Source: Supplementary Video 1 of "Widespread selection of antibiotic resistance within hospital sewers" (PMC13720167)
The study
The authors collect wastewater from Swedish hospitals and municipal treatment plants, and test whether it favours antibiotic-resistant bacteria and which antibiotics might be responsible. As part of this they use fluorescent reporter proteins in living E. coli to look at how wastewater or antibiotics affect cells.

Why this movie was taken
It is the untreated control of a set of four videos; the others show cells given the proton ionophore CCCP or one of two sterile-filtered hospital wastewaters. The cells are E. coli RC1 (min genes minCDE deleted) carrying plasmid pFX9, which expresses GFP-MinD together with MinE, induced with 10 µM IPTG. Green is GFP-MinD, a protein involved in division site regulation whose localisation depends on the membrane potential. It is a single-panel widefield fluorescence view with a 100× oil objective, one image every 15 s for 2 min (9 frames), taken after the 30 min incubation step. No clock or scale bar is visible in the frames; scale is not given.

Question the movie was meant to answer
Where is the GFP-MinD signal in untreated cells, and does its position change over time?

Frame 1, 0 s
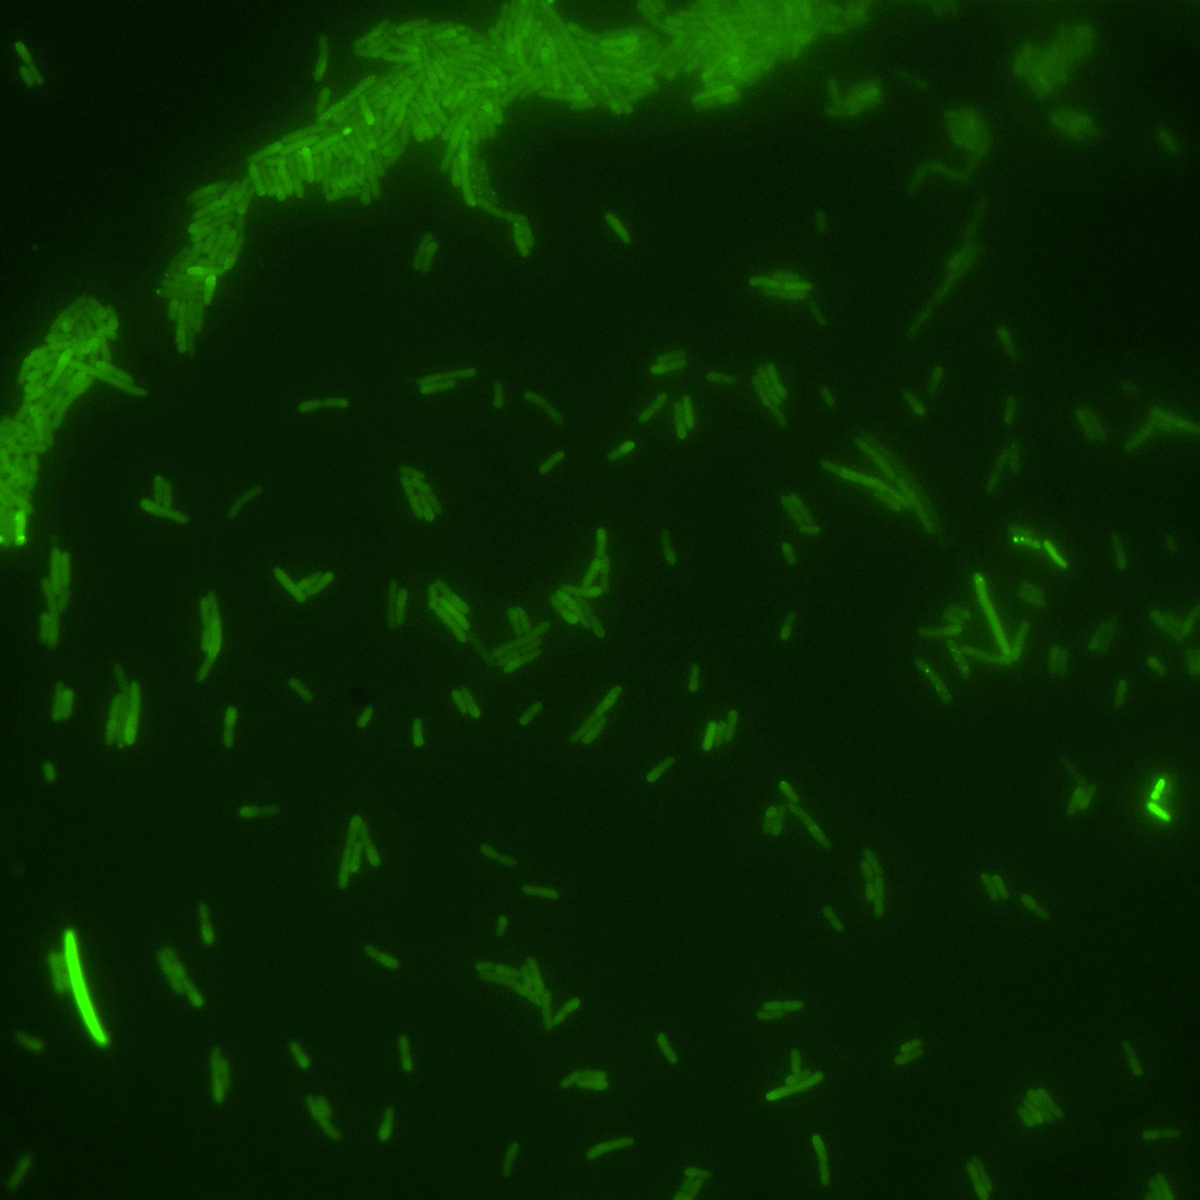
These E. coli carry the part of the Min system that moves. MinD with bound ATP dimerises and attaches to the inner membrane through an amphipathic helix; MinE then triggers ATP hydrolysis and releases it. Repeated binding and release is known to sweep MinD from pole to pole, with a period of about 40 s at room temperature (PMC2749335). Normally MinC rides along and keeps FtsZ rings away from the poles. Here minCDE is deleted and the plasmid restores only GFP-MinD and MinE, so the oscillation can serve as a reporter while polar division stays unblocked. That probably contributes to the mixture of short cells and long filaments. Because MinD's membrane attachment depends on membrane potential, this untreated control shows the pattern against which CCCP and wastewater will be judged.

At this moment most cells, both scattered and packed into a dense raft, contain moderate GFP-MinD. In roughly two-thirds of the isolated rods one end is clearly brighter than the other, as expected if MinD is gathered at one pole, while the rest look nearly even or could be caught mid-transfer. A few cells are far brighter, probably from uneven plasmid expression, and a few show small foci, perhaps aggregates or stressed cells. One frame cannot distinguish oscillation from fixed polar accumulation; the following 15 s steps can.

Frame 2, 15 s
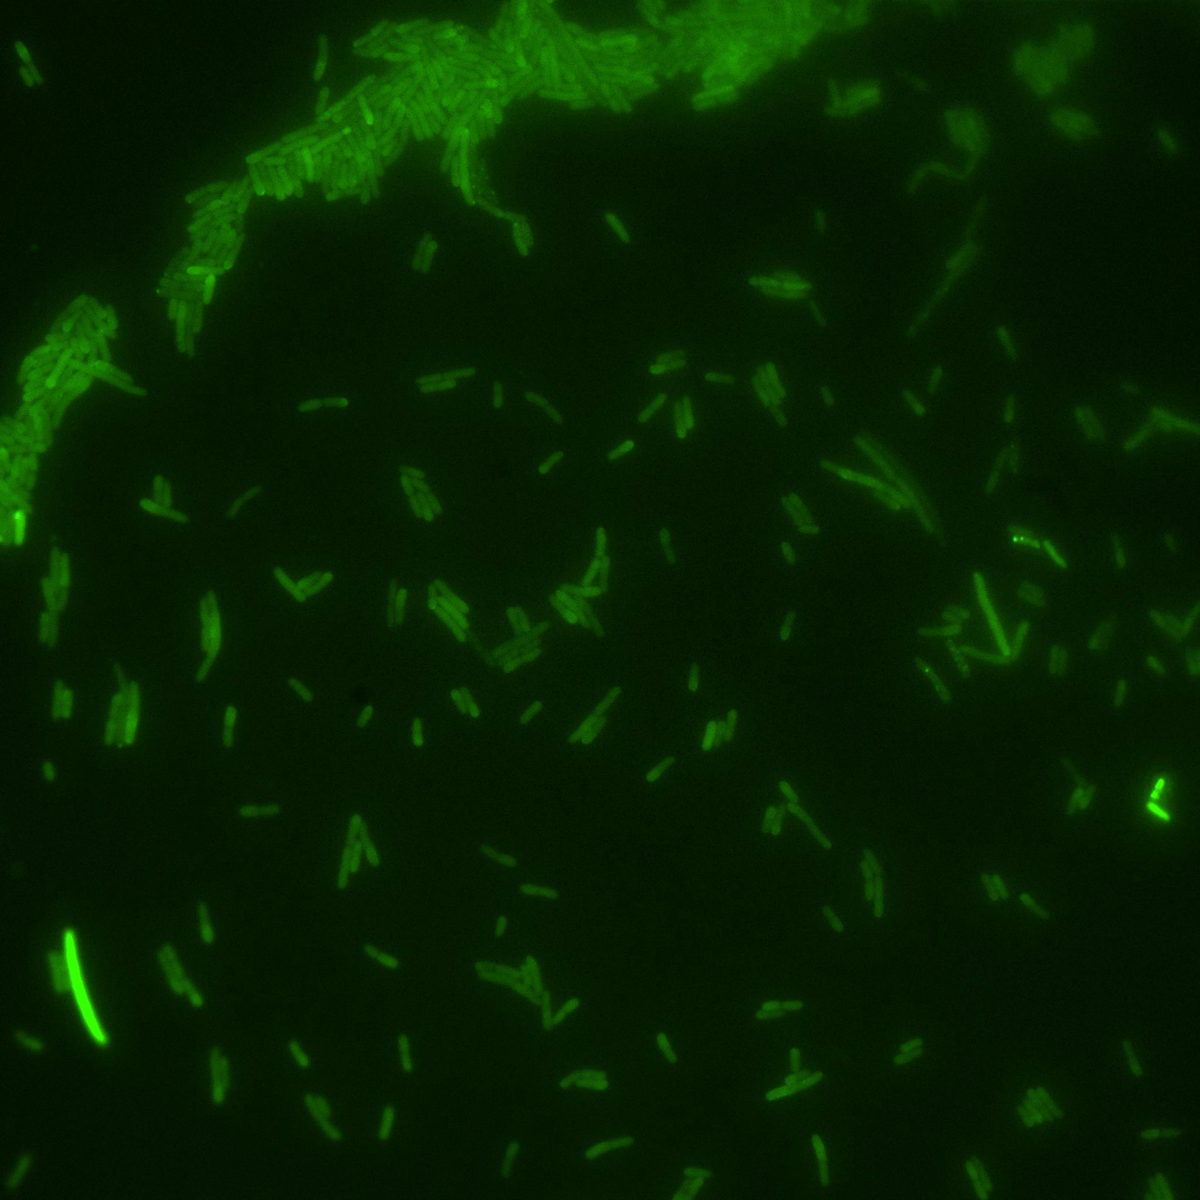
GFP-MinD is relocating within individual cells, which argues against the fixed polar accumulation left open at 0 s. In one bright rod crossing the middle of the left-hand raft, the MinD-rich end switches from the upper to the lower pole. The very bright cell at that raft's lower tip, lit at both poles at 0 s, loses its lower cap and concentrates signal at the upper one. A nearly even isolated pair of end-to-end cells, or one constricting cell, now has a brighter outer pole. The cells themselves stay put, and these shifts run in different directions in different cells, so a focus change or bleaching is an unlikely cause.

Probably MinE is stripping MinD from one pole by triggering ATP hydrolysis, and the freed MinD recharges with ATP and binds the opposite membrane. Each cell seems to keep its own phase. One step shows redistribution, not yet a repeating cycle, and many cells change little. The brightest filament stays almost uniformly lit, perhaps because overexpressed MinD outweighs the pattern, although it saturates the detector along much of its length. One evenly lit rod beside a cell with foci loses about a third of its signal while its neighbours lose under a tenth. Its signal may be leaking out through a damaged membrane, or be autofluorescence that bleaches easily.

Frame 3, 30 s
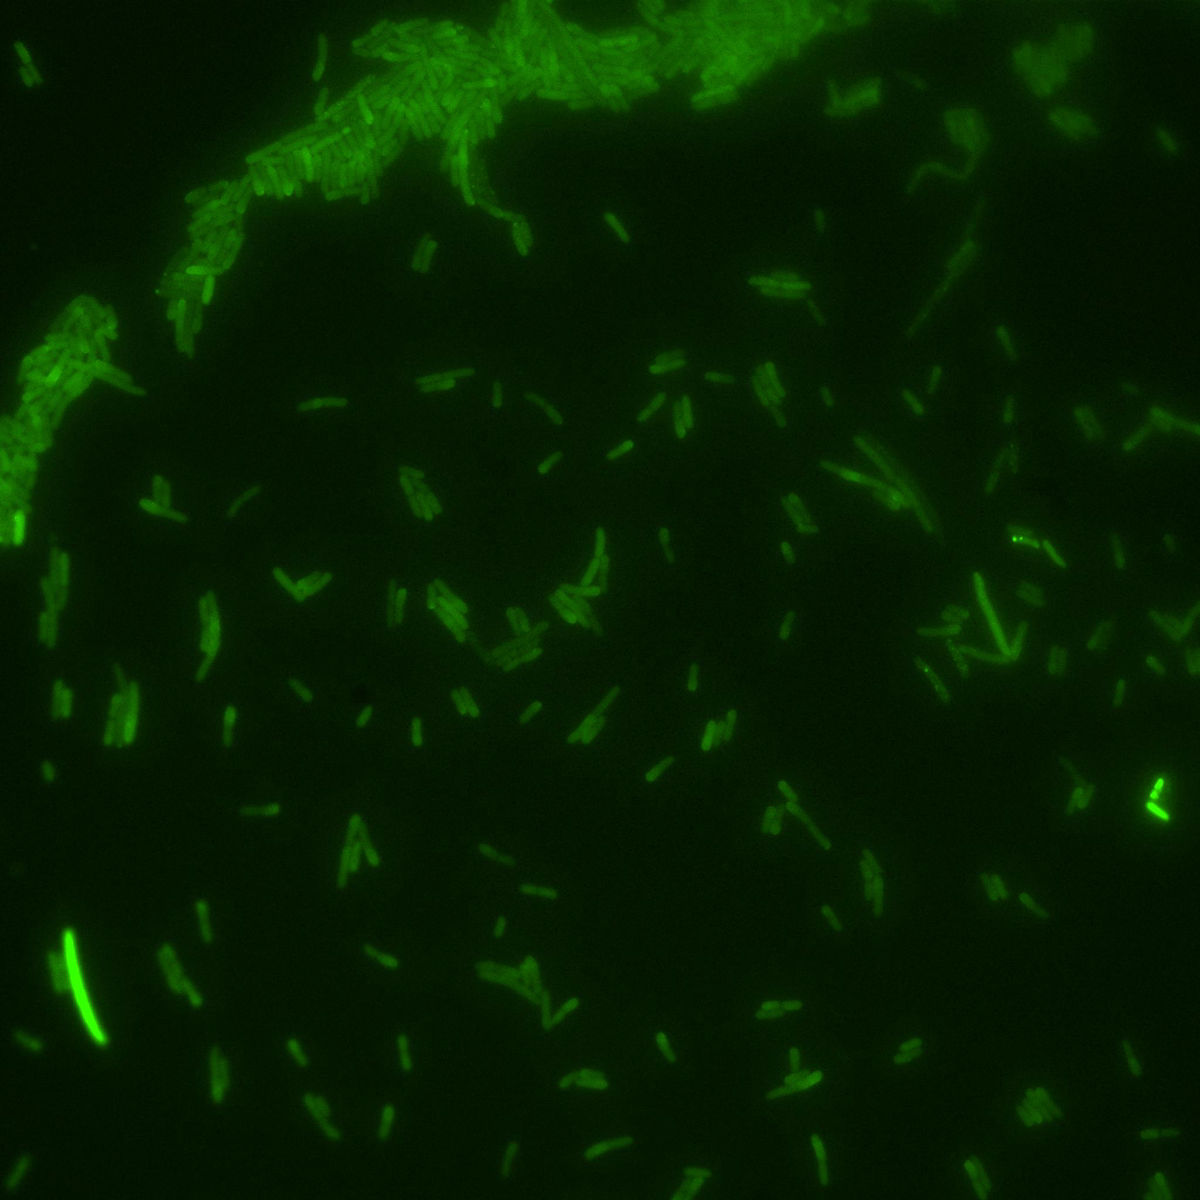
GFP-MinD keeps redistributing, and complete end-to-end switches now appear in isolated rods. In the lower left, an isolated rod that held its MinD at the lower end through 15 s now carries it at the upper end, and a longer constricted cell nearby reverses too. In the isolated end-to-end pair (or constricting cell), the bright outer pole fades while MinD collects just to the other side of the junction. In the bright rod of the left-hand raft, the lower-pole cap spreads back toward the middle of the cell, and the very bright cell at the raft's tip becomes more even along its length, still favouring its upper half. A longer cell in a small lower-right cluster brightens strongly toward its upper end. Gains alongside losses argue against bleaching as the main cause.

Probably MinE is dismantling the MinD caps, and the even cells are caught between polar phases, with MinD in transit or rebinding. This supports reversible polar binding, though a full return to the starting pole is not yet clear, and 15 s sampling may miss intermediate steps. The brightest filament remains nearly uniform, and most rods keep the bias they had at 15 s, so many half-cycles last longer than one step.

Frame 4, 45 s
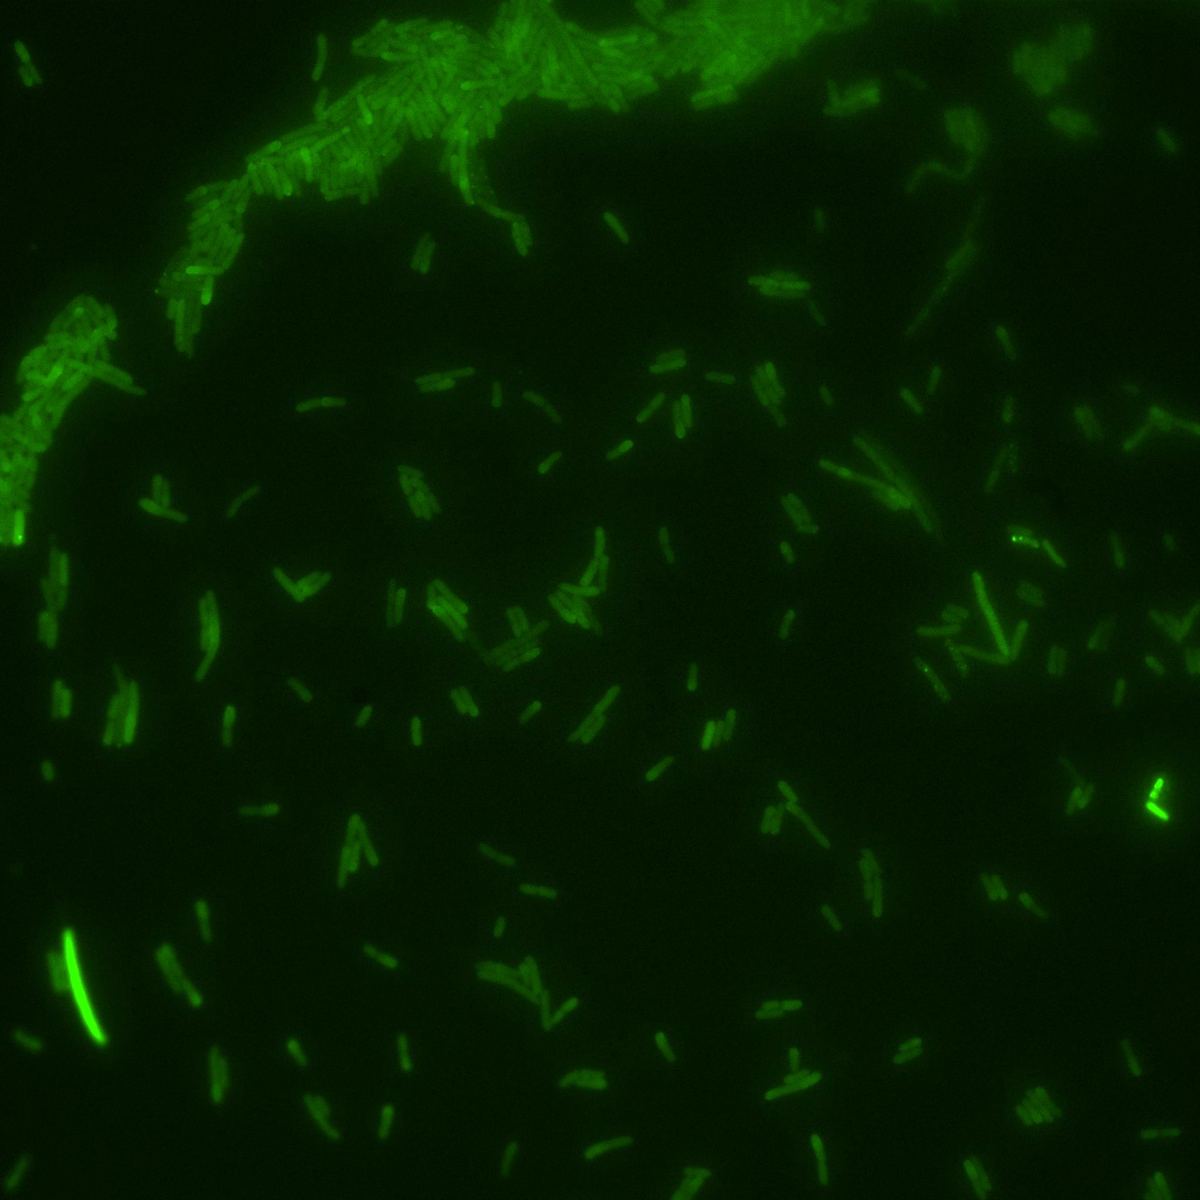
GFP-MinD has now crossed the cell in several more places, so binding at either pole looks reversible. A bright rod at the lower end of the upper raft, which held MinD at its upper pole until 15 s and was even at 30 s, now has a clear lower-pole cap. The very bright cell at the left-hand raft's tip, upper-biased at 15 s, now carries its signal at the lower pole, one of the two it occupied at 0 s. In the lower-right cluster, the longer cell loses part of its upper cap and regains signal at the opposite end, so it is caught with MinD at both. The bright rod inside the left-hand raft keeps its MinD in the middle of the cell without rebuilding a cap. Along the upper raft's edge, some outward-facing caps seen at 30 s weaken.

Probably MinD released by MinE recharges with ATP and rebinds cooperatively at a MinE-poor pole. These returns fit oscillation, but 15 s sampling may skip a visit to the opposite pole, so they do not fix the period. The cells remain out of step with one another, and the brightest filament is still nearly uniform.

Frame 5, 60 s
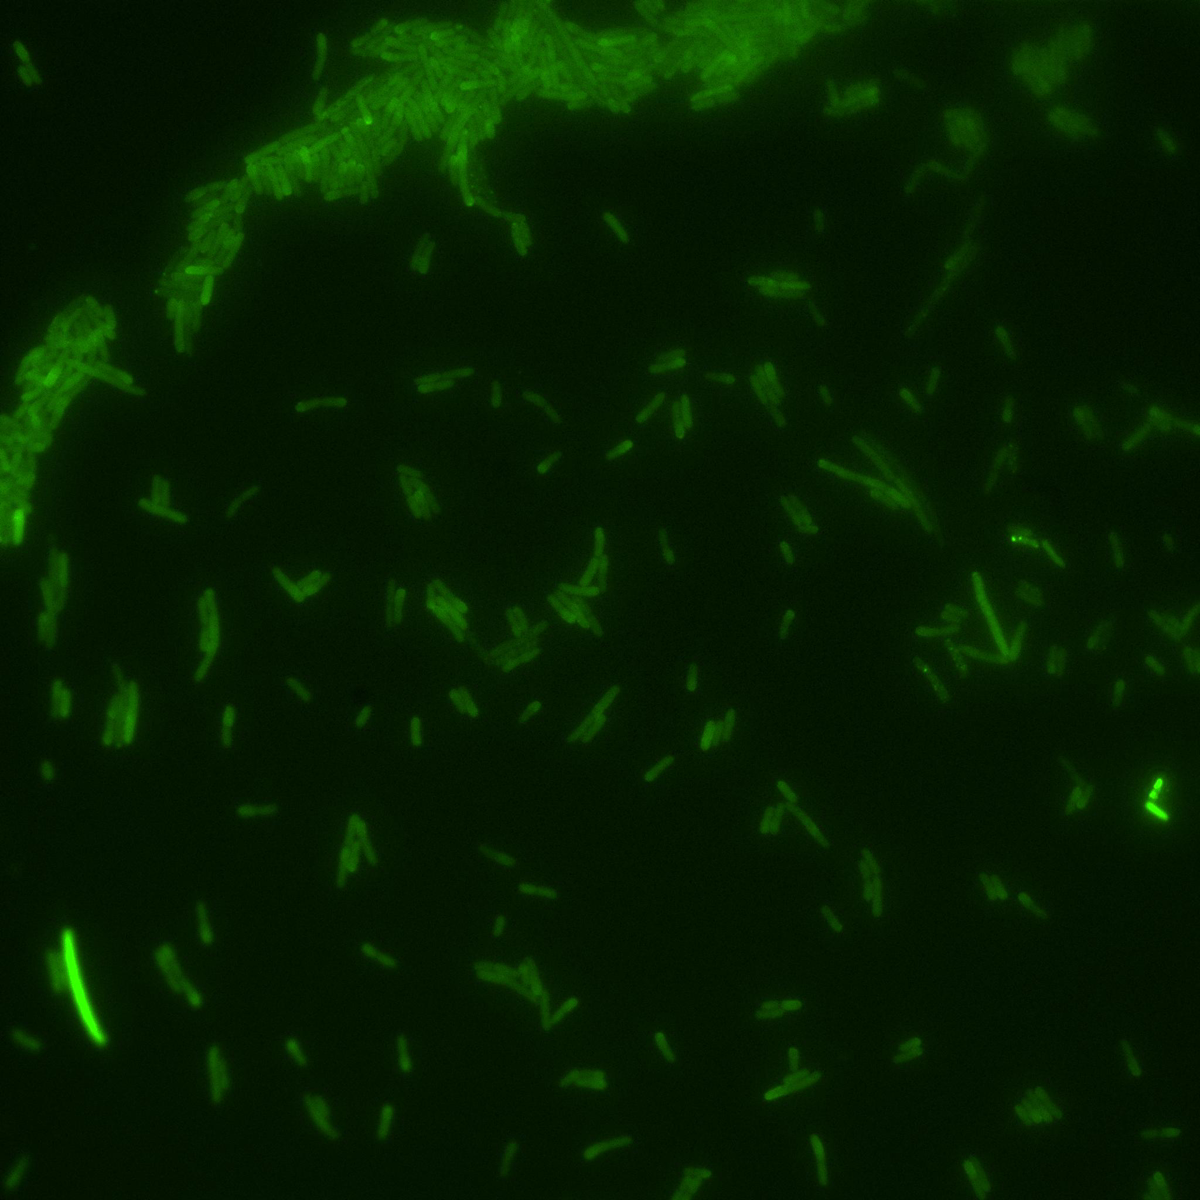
GFP-MinD has switched poles again, and some cells now show more than one reversal. In the very bright cell at the left-hand raft's tip, the lower-pole signal seen at 45 s is gone and the upper pole is enriched, as it was at 15 s. The isolated lower-left rod that switched ends by 30 s has switched back, completing a there-and-back cycle, and the longer cell of the lower-right cluster again favours its lower end, as at 0 s. In the small T-shaped group nearer the rafts, the longer cell's signal moves from one end toward the other. The slender end-to-end pair, or constricting cell, now has two brighter outer ends and a dimmer middle.

Repeated alternation strengthens the case for oscillation, probably through MinE-triggered release and cooperative rebinding at the opposite pole. In the raft-tip cell, successive upper-pole peaks fall about 45 s apart, but 15 s sampling could hide a faster cycle. By contrast, the compact foci in a small right-hand cluster stay fixed, which fits aggregates better than cycling MinD. The brightest filament remains nearly uniform.

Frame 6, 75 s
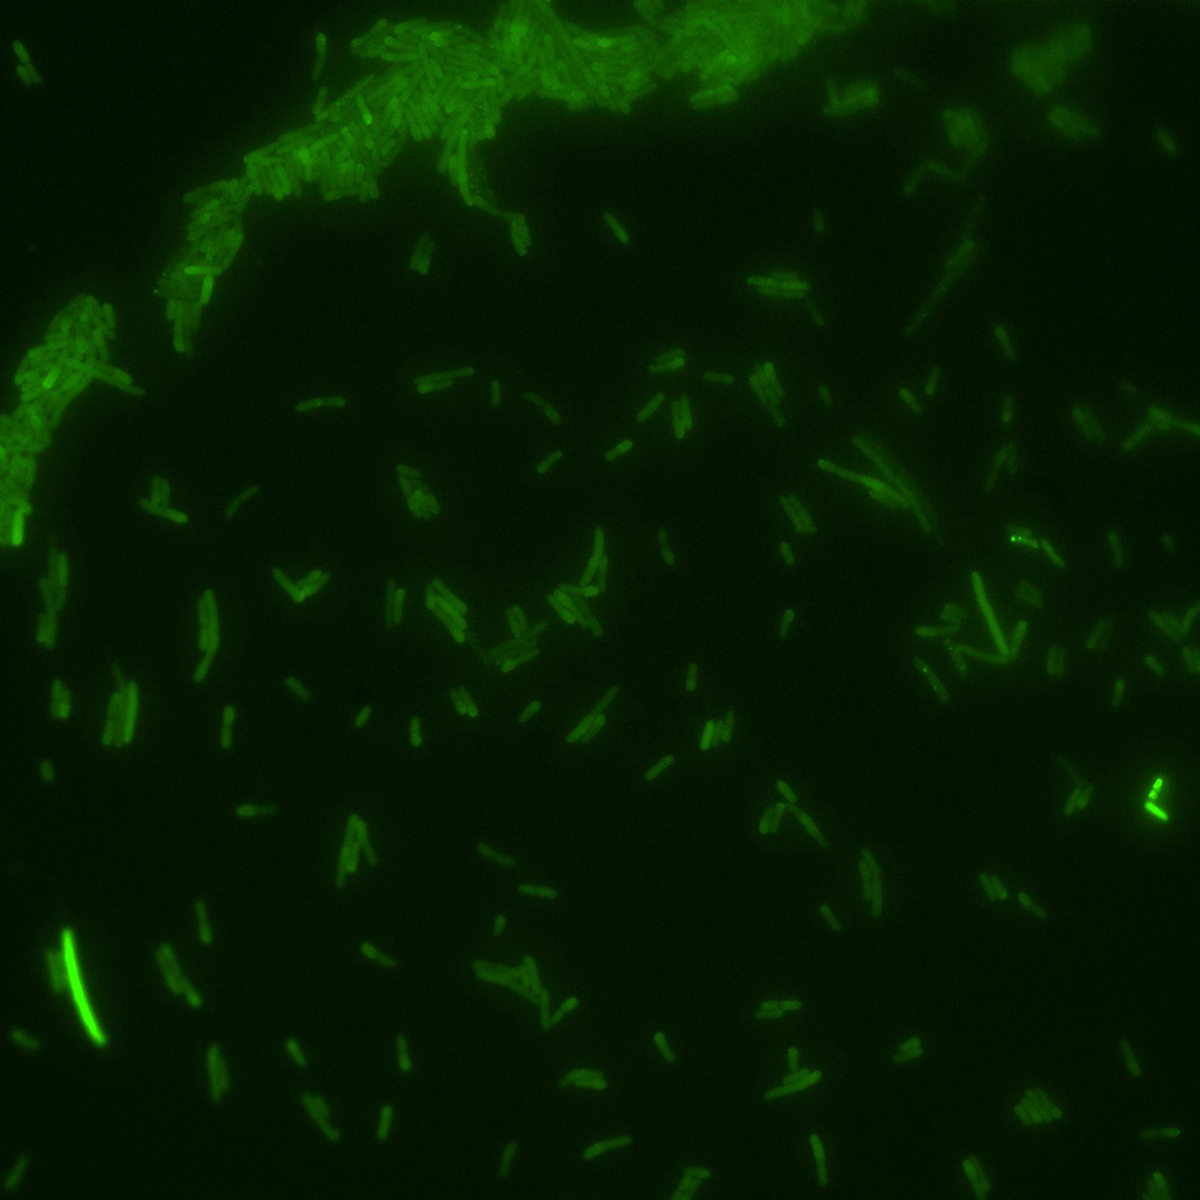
GFP-MinD completes another pole-to-pole transfer in several cells. The raft-tip cell again holds its MinD at the lower pole, after the upper pole at 60 s and the lower at 45 s. It has changed poles at each of the last two steps, so its apparent period is near 30 s, which is as short as 15 s sampling can follow; a faster, undersampled cycle remains possible. In the T-shaped group, the longer cell's MinD has collected at the lower-right end, and the longer cell of the lower-right cluster has moved its signal back to its upper end. An isolated rod in the lower left changes from nearly even to one brighter end.

The slender cell or end-to-end pair has shifted signal from its outer ends to a narrow zone just on one side of the junction, while the far outer end stays moderately bright. If it is one long cell, MinD is probably alternating between poles and midcell, as known in long cells; if two, one has moved its cap to the shared junction ahead of the other. The brightest filament stays nearly uniform and the compact foci stay fixed, so these cells still show no visible cycling.

